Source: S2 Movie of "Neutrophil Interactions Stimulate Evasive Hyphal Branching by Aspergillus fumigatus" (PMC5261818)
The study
The authors grow hyphae of the mould A. fumigatus inside a microfluidic device that confines them to narrow straight channels, add human immune cells, and film the encounters at single-cell resolution.

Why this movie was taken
It is part of the basic description of encounters between hyphae and neutrophils isolated from human blood. Hyphae express cytosolic EGFP (green); neutrophil nuclei are stained with Hoechst (blue); the grey image shows the channel walls. Each channel is 10 µm wide and 10 µm deep, with round 50 µm "swarming chambers" along it. Hyphae grow in from an inner chamber and neutrophils are loaded into an outer channel; in the first frame green is on the left and blue on the right. Three examples, labelled in the frames, differ in the number of neutrophils, rising across the examples. Imaged with a 10x lens at 37°C. Scale bar 50 µm. The printed clock reads 0 min in the first frame (Example 1) and 130 min in the last (Example 3); whether it restarts for each example, and the frame interval, are not stated.

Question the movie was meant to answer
What do the hyphae and neutrophils do when they meet, and does this differ with the number of neutrophils?

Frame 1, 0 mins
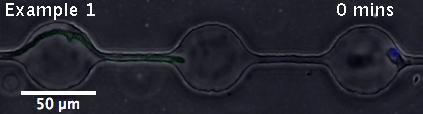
An *A. fumigatus* hypha and a human neutrophil share one narrow passage but have not yet met. The hypha is a walled, turgor-driven tube that extends only at its tip, where vesicles carried along the cytoskeleton deliver membrane and wall-building enzymes; new growth directions come from branching or from the tip turning. Its cytosolic EGFP reports an intact, filled cytoplasm, so abrupt loss would suggest lysis. The neutrophil crawls by actin-driven protrusion and follows chemoattractants. In other work, neutrophils facing hyphae too long to engulf attack from outside with oxidants, granule proteins and sometimes extracellular DNA traps, and recruit others by releasing LTB4, the basis of swarming. The experiment asks whether contact stops, redirects or kills the hypha, and whether that depends on neutrophil number.

Here the hypha has followed the wall of the first chamber, crossed the connecting channel and just pushed its smooth, rounded tip into the middle chamber, which holds no neutrophil. That shape suits a healthy, growing tip, though one frame cannot show growth. A single Hoechst-stained neutrophil sits at the far mouth of the third chamber, roughly 140 µm ahead of the tip. Whether it has sensed the fungus cannot yet be told.

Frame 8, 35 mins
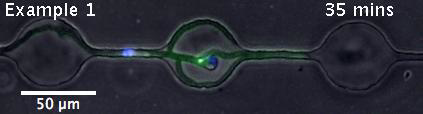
The neutrophil stops the hypha's apex but not the hypha, which responds by branching. By 5 min a neutrophil, probably the one first seen, has crossed over 100 µm and sits directly on the tip, a speed and accuracy that suggest chemotaxis. The apex gains about 20 µm up to this contact, then almost nothing by 10 min.

Within another 5 min, at 15 min, two short stubs stand out from the hypha roughly 20–30 µm behind the blocked tip, and by 20 min they are clear branches. By 25 min a third outgrowth skirts the neutrophil, either a subapical branch or the apex turning. Growing at roughly 4–6 µm/min, it has nearly reached the third chamber by 35 min, while the other two curve along the walls. The hypha has probably redirected vesicle delivery to new polarity sites, and the EGFP in its growing branches argues against lysis there. The bright spot at the contact is ambiguous: packed cytoplasm or fungal protein in the neutrophil.

A second neutrophil, in the third chamber at 10 min, has passed the tip by 15 min and settles against the hypha in the channel behind. Neither visibly halts the branches.

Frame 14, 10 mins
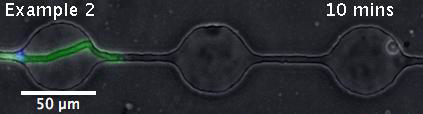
The hypha in Example 1 escapes: its new leading tip crosses the third chamber and leaves along the far channel by 50 min, at about 6 µm/min. By 40 min a third neutrophil lies along its flank without slowing it. The original tip remains blocked under the first neutrophil, so the fungus keeps growing through a new apex. Its oldest segment, already faint, fades further, and the dimming reaches into the connecting channel where the second neutrophil sits, while the young branches stay bright. Vacuolation of old hypha, bleaching and neutrophil damage are all possible, and nothing here separates them.

In Example 2, where the clock restarts, a neutrophil about 140 µm ahead of the tip is gone by 5 min, and one, probably the same cell, sits behind the tip at the chamber's inner mouth. That implies roughly 30 µm/min, with the cell bypassing the apex. Its nucleus straddles the hypha, suggesting the body is squeezed around it. The apex still gains about 30 µm per 5 min, following the wall into the next channel unbranched. Flank contact apparently leaves tip secretion intact, so where a neutrophil attaches may matter.

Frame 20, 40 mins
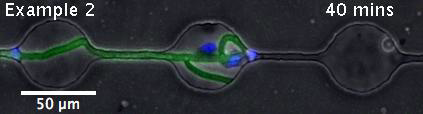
Tip contact again stops the apex and is followed by branching. The hypha runs at about 7–8 µm/min through the channel and across the middle chamber, with the earlier neutrophil still on its flank, supporting the idea that where a cell attaches matters. By 25 min a neutrophil from the outer side sits on the apex, which gains almost nothing more. A second follows and settles alongside the hypha by 30 min.

Small buds show by 30 min, one just behind the blocked tip and one roughly 30 µm back. Each then extends at about 3–4 µm/min, so their combined growth roughly matches the parent's earlier rate, as if the same supply of secretory vesicles were split between new polarity sites (a guess). Retained EGFP argues against lysis.

By 40 min both branches have reached the chamber wall. The one nearer the tip has curved to the outer exit, where another neutrophil now sits at its end. Whether that branch is stopped too is not yet clear.

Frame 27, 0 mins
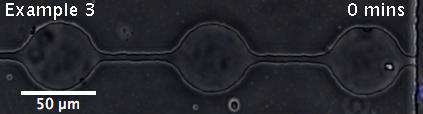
The hypha in Example 2 escapes too, even with about five neutrophils attached. The neutrophil at the outer exit of the middle chamber does not stop the branch: by 50 min EGFP-filled hypha extends about 20–25 µm beyond it, then advances at roughly 5 µm/min. So tip contact does not always arrest growth; perhaps this neutrophil never capped the apex, leaving its secretion machinery intact. The original tip stays blocked. The second branch also turns into the exit, and by 60 min three hyphae fan out in the third chamber, so another branch probably formed out of sight. The brighter EGFP in the channel probably reflects overlapping hyphae. One has left the chamber by 70 min.

As the front escapes, the oldest hypha in the first chamber loses over half its EGFP between 40 and 70 min. The fade is gradual, and some of it late on is shared with young segments, so it fits vacuolation or bleaching better than sudden lysis, though slow damage cannot be excluded.

Another neutrophil, seen in the third chamber at 45 min, probably joins the cluster by 50 min. Recruitment therefore continues, but the cells collect around the stalled tip while growth moves beyond them.

Example 3 begins with no hypha or neutrophil in the chambers; Hoechst marks cells in the adjacent loading channel.

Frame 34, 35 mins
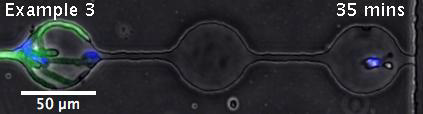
The fungus loses its leading apex again and replaces it with several new ones. EGFP in the inner channel is about twice as bright as at the entering tip, so this is probably a bundle of overlapping hyphae rather than one. The leading tip enters the first chamber by 5 min and gains about 17 µm by 10 min, when a neutrophil straddles it just behind the apex; a second is crossing the chamber. Growth then stops, although the apex looks uncovered. This weakens my idea that only capping stops growth: contact behind the apex may suffice, perhaps by disturbing vesicle delivery or local polarity.

By 15 min a first outgrowth already stands beside the attached neutrophil, but it stays a blunt stub, so new apices can stall too. Neutrophils pack the inner mouth by 20 min, and further outgrowths emerge among them. By 35 min at least three long branches fan out, the longest growing at about 5 µm/min along the wall. They may arise from more than one hypha, so their combined growth cannot be compared with one parent tip's. EGFP in the trunk and continued branch growth argue against killing.

A neutrophil now meets the central branch at the outer mouth, and another enters the third chamber, so recruitment continues.

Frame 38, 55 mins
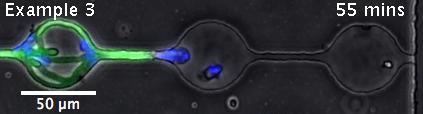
A second line of defence forms at the new leading apex, which stops. The branch along the chamber wall passes the neutrophils at the outer mouth and runs into the connecting channel at about 4–5 µm/min, so their flank contact did not arrest it. By 45 min a neutrophil fills the channel directly against its tip, and the apex then gains nothing through 55 min. Head-on contact again coincides with arrest, though in so narrow a channel a physical plug and chemical attack on the tip cannot be separated.

A lower branch has meanwhile curved up the wall to the same exit, so growth continued elsewhere; the bright EGFP in the channel may include overlapping hyphae. The trunk stays filled, again arguing against lysis.

Neutrophils keep arriving: by 50–55 min the enlarged Hoechst signal suggests a second has joined the plug, while another, probably the cell seen in the third chamber at 50 min, is crossing the middle chamber. This directed stream fits chemoattractant relay, perhaps LTB4, or fungal signals. No branch has yet appeared beyond the plug.

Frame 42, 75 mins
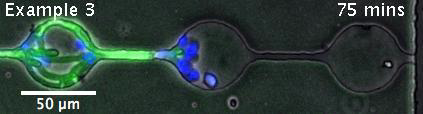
The neutrophils build a swarm-like cluster in front of the stalled apex. At 60 min cells are strung out between the device entrance and the middle chamber. By 65 min the third chamber is empty, implying speeds of at least 15 µm/min, and by 75 min about five or six nuclei pack the middle chamber's inner mouth, with another cell just behind. This accelerating, directed recruitment fits LTB4 relay by neutrophils already at the hypha, though fungal chemoattractants could also contribute.

The cluster does not clearly seal the passage. The main EGFP front in the channel gains almost nothing, but EGFP appears faintly among the nuclei by about 65 min and is distinct by 75 min, roughly 20 µm beyond that front. A hypha has probably squeezed past the plugging neutrophil, hidden by it in the narrow channel; fungal material taken up by neutrophils is the alternative. If it is hypha, it advanced at only about 1 µm/min, so the swarm may slow growth. The trunk and branches keep their EGFP, giving no sign of lysis.

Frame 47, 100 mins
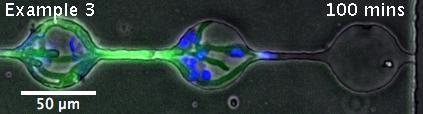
The hypha breaks through the swarm and fans out beyond it. By 80 min an EGFP-filled hypha emerges between the clustered nuclei, so the signal seen among them at 75 min was most likely hypha, not engulfed fungal material. A neutrophil settles on this apex by 85 min and moves outward with it while it gains roughly 1–3 µm/min; by 95 min a hypha has passed beside it to the outer mouth. Contact at a tip is therefore not always sufficient to arrest it.

Further outgrowths follow: one along the lower wall from 90 min, at about 3 µm/min, one at the upper wall by 95–100 min, and a second central hypha. The fungus has probably set up several new polarity sites within or behind the cluster.

The neutrophils attached longest change state. In the first chamber, compact Hoechst-stained nuclei at the inner mouth spread into a dim haze by 80–85 min, over an hour after the first cells attached, and those at the outer mouth follow by 95 min. Chamber walls stay sharp, so lost focus is unlikely; the chromatin is probably decondensing, through death or trap release. EGFP there dims gradually, perhaps through vacuolation or bleaching, without abrupt loss indicating lysis.

By 100 min a new neutrophil occupies the next channel, just ahead of the leading hyphae, so another head-on encounter is imminent.

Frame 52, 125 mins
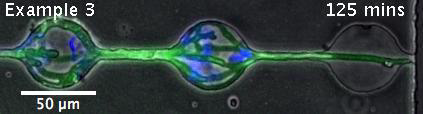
The hypha escapes Example 3 too, despite the largest neutrophil response. The head-on encounter I expected does not stop it: by 105 min the neutrophil in the outer channel has probably moved inward past the growing tip, joining the cell at the middle chamber's outer mouth, while EGFP-filled hypha occupies the channel. With no neutrophil now ahead, the apex grows at about 4 µm/min, crosses the third chamber straight and unbranched, and reaches the outer exit by 125 min. Behind it, the branches converge on the same mouth, and a short new outgrowth appears in the upper cluster by 120 min.

From about 115 min, neutrophils at the middle chamber's inner mouth lose their compact nuclei and their Hoechst signal spreads into a haze, repeating what the longer-attached cells in the first chamber did earlier. That order suggests a delayed response to contact, probably chromatin decondensation through death or extracellular trap release, though overlap could contribute. EGFP in the hyphae beside this haze does not fall. In the first chamber it keeps fading, to roughly half its 65-min level, but too gradually to indicate sudden lysis. So the neutrophils delay and reroute growth without demonstrable killing.

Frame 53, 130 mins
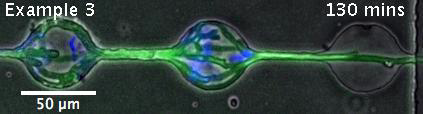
The fungus now gets out of the confined path and into the channel where the neutrophils were loaded. The leading apex crosses the outer exit of the third chamber, and a second hypha follows: its EGFP-bright end, overlapping the leader, advances about 15 µm into the third chamber, or roughly 3 µm/min. This is probably one of the branches that converged on the middle chamber's exit, or a branch of the leader, so at least two apices are active beyond the swarm. By contrast, the short outgrowth inside the upper cluster has forked into two blunt stubs and extends only about 0.5 µm/min, as if growth among the neutrophils is held back.

The neutrophils stay massed around older hyphae and none pursues these tips. The Hoechst haze at the inner mouth persists, and neighbouring hyphae keep their EGFP, again giving no sign of lysis.

Across the three examples, neutrophils repeatedly stall leading tips, and branching follows. The largest group stalls the front twice and coincides with the most branching, but no example is contained. With one encounter per example, and probably a bundle of hyphae entering Example 3, a dependence on number remains only suggestive.

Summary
The hypha extends by secretion at its tip, and neutrophils crawl toward it and attack from outside. In each example, neutrophil contact at or near a leading tip is followed by arrest, then outgrowths behind it, as if secretion moved to new polarity sites. In Example 1, contact by 5 min blocks the tip, two stubs show by 15 min, and a new leading tip leaves the third chamber by 50 min. In Example 2, the tip stalls at about 25 min, buds show by 30 min, and one hypha leaves by 70 min. In Example 3, the tip stalls at about 10 min, a first outgrowth shows by 15 min, and at least three long branches fan out by 35 min. Neutrophils plug the channel at 45 min and cluster by 75 min, probably through LTB4 relay (LTB4 sensing is required for swarming against Candida, PMC9576560), yet hyphae emerge through them from 80 min, branch again by 100 min and reach the loading channel by 130 min. Nuclei of the longest-attached neutrophils spread into haze from about 80 min. EGFP fades slowly in old hyphae but never collapses at the front.

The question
Partly answered. Neutrophils find the hypha, attach and often stall its tip, and the hypha then branches and grows around them (Example 2, 40 min; Example 3, 35 and 100 min). More neutrophils coincide with more branching and repeated stalling, but none of the three groups contains the fungus. The effect of number is only suggestive. The path from first chamber to outer exit takes about 70 min in Example 2 and 120 min in Example 3, mainly because the front stalls twice; from the middle chamber to that exit, all three take about 50 min. The study's device-wide movie also shows that Example 3 enters as a bundle that has already met neutrophils and branched. The same movie shows hyphae from at least five of eight channels reaching the outer channel by 185 min. In the study's neutrophil-free movie, hyphae cross three similar chambers unbranched at about 5 µm/min, so confinement alone does not explain the branching. They do branch within about 10 min of hitting a solid obstacle, so blocking the tip is sufficient; whether neutrophils add a chemical signal is not shown.

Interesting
First, contact position may matter. Flank-attached neutrophils let tips extend, while contact at or just behind an apex often precedes arrest, though not always. A neutrophil may act partly as a physical block: solid obstacles also induce branching in this fungus, and in Neurospora a head-on collision dissolves the tip's vesicle cluster before two branches form (PMC6613077). Moderately sure; arrest with the apex apparently uncovered (Example 3, 10–15 min) is harder to explain this way. Test by imaging labelled secretory vesicles during contact, and by comparing live neutrophils with inert cell-sized beads at the tip and on the flank.

Second, Hoechst signal turns hazy in sequence in Example 3: in the first chamber from about 80 min, then in the later cluster from about 115 min, roughly an hour after attachment in each. Neutrophils may be dying or releasing extracellular traps; in other work traps against A. fumigatus hyphae killed only moderately and may mainly restrict spread (PMC2861696). Sure of the spreading, unsure of its cause; test with a membrane-impermeant DNA dye, citrullinated histone staining and DNase. Old hyphae also fade, but neutrophil-free hyphae fade similarly, whereas the study's killing movie shows EGFP collapsing within 5–20 min, so slow fading is weak evidence of killing.

Third, neutrophils stay massed on older segments while new tips leave unpursued. Swarm signals or adhesion may hold them there, making branching an effective escape. Moderately sure of the pattern, unsure of the cause; test by blocking LTB4 receptors or integrins and tracking neutrophils relative to each tip.

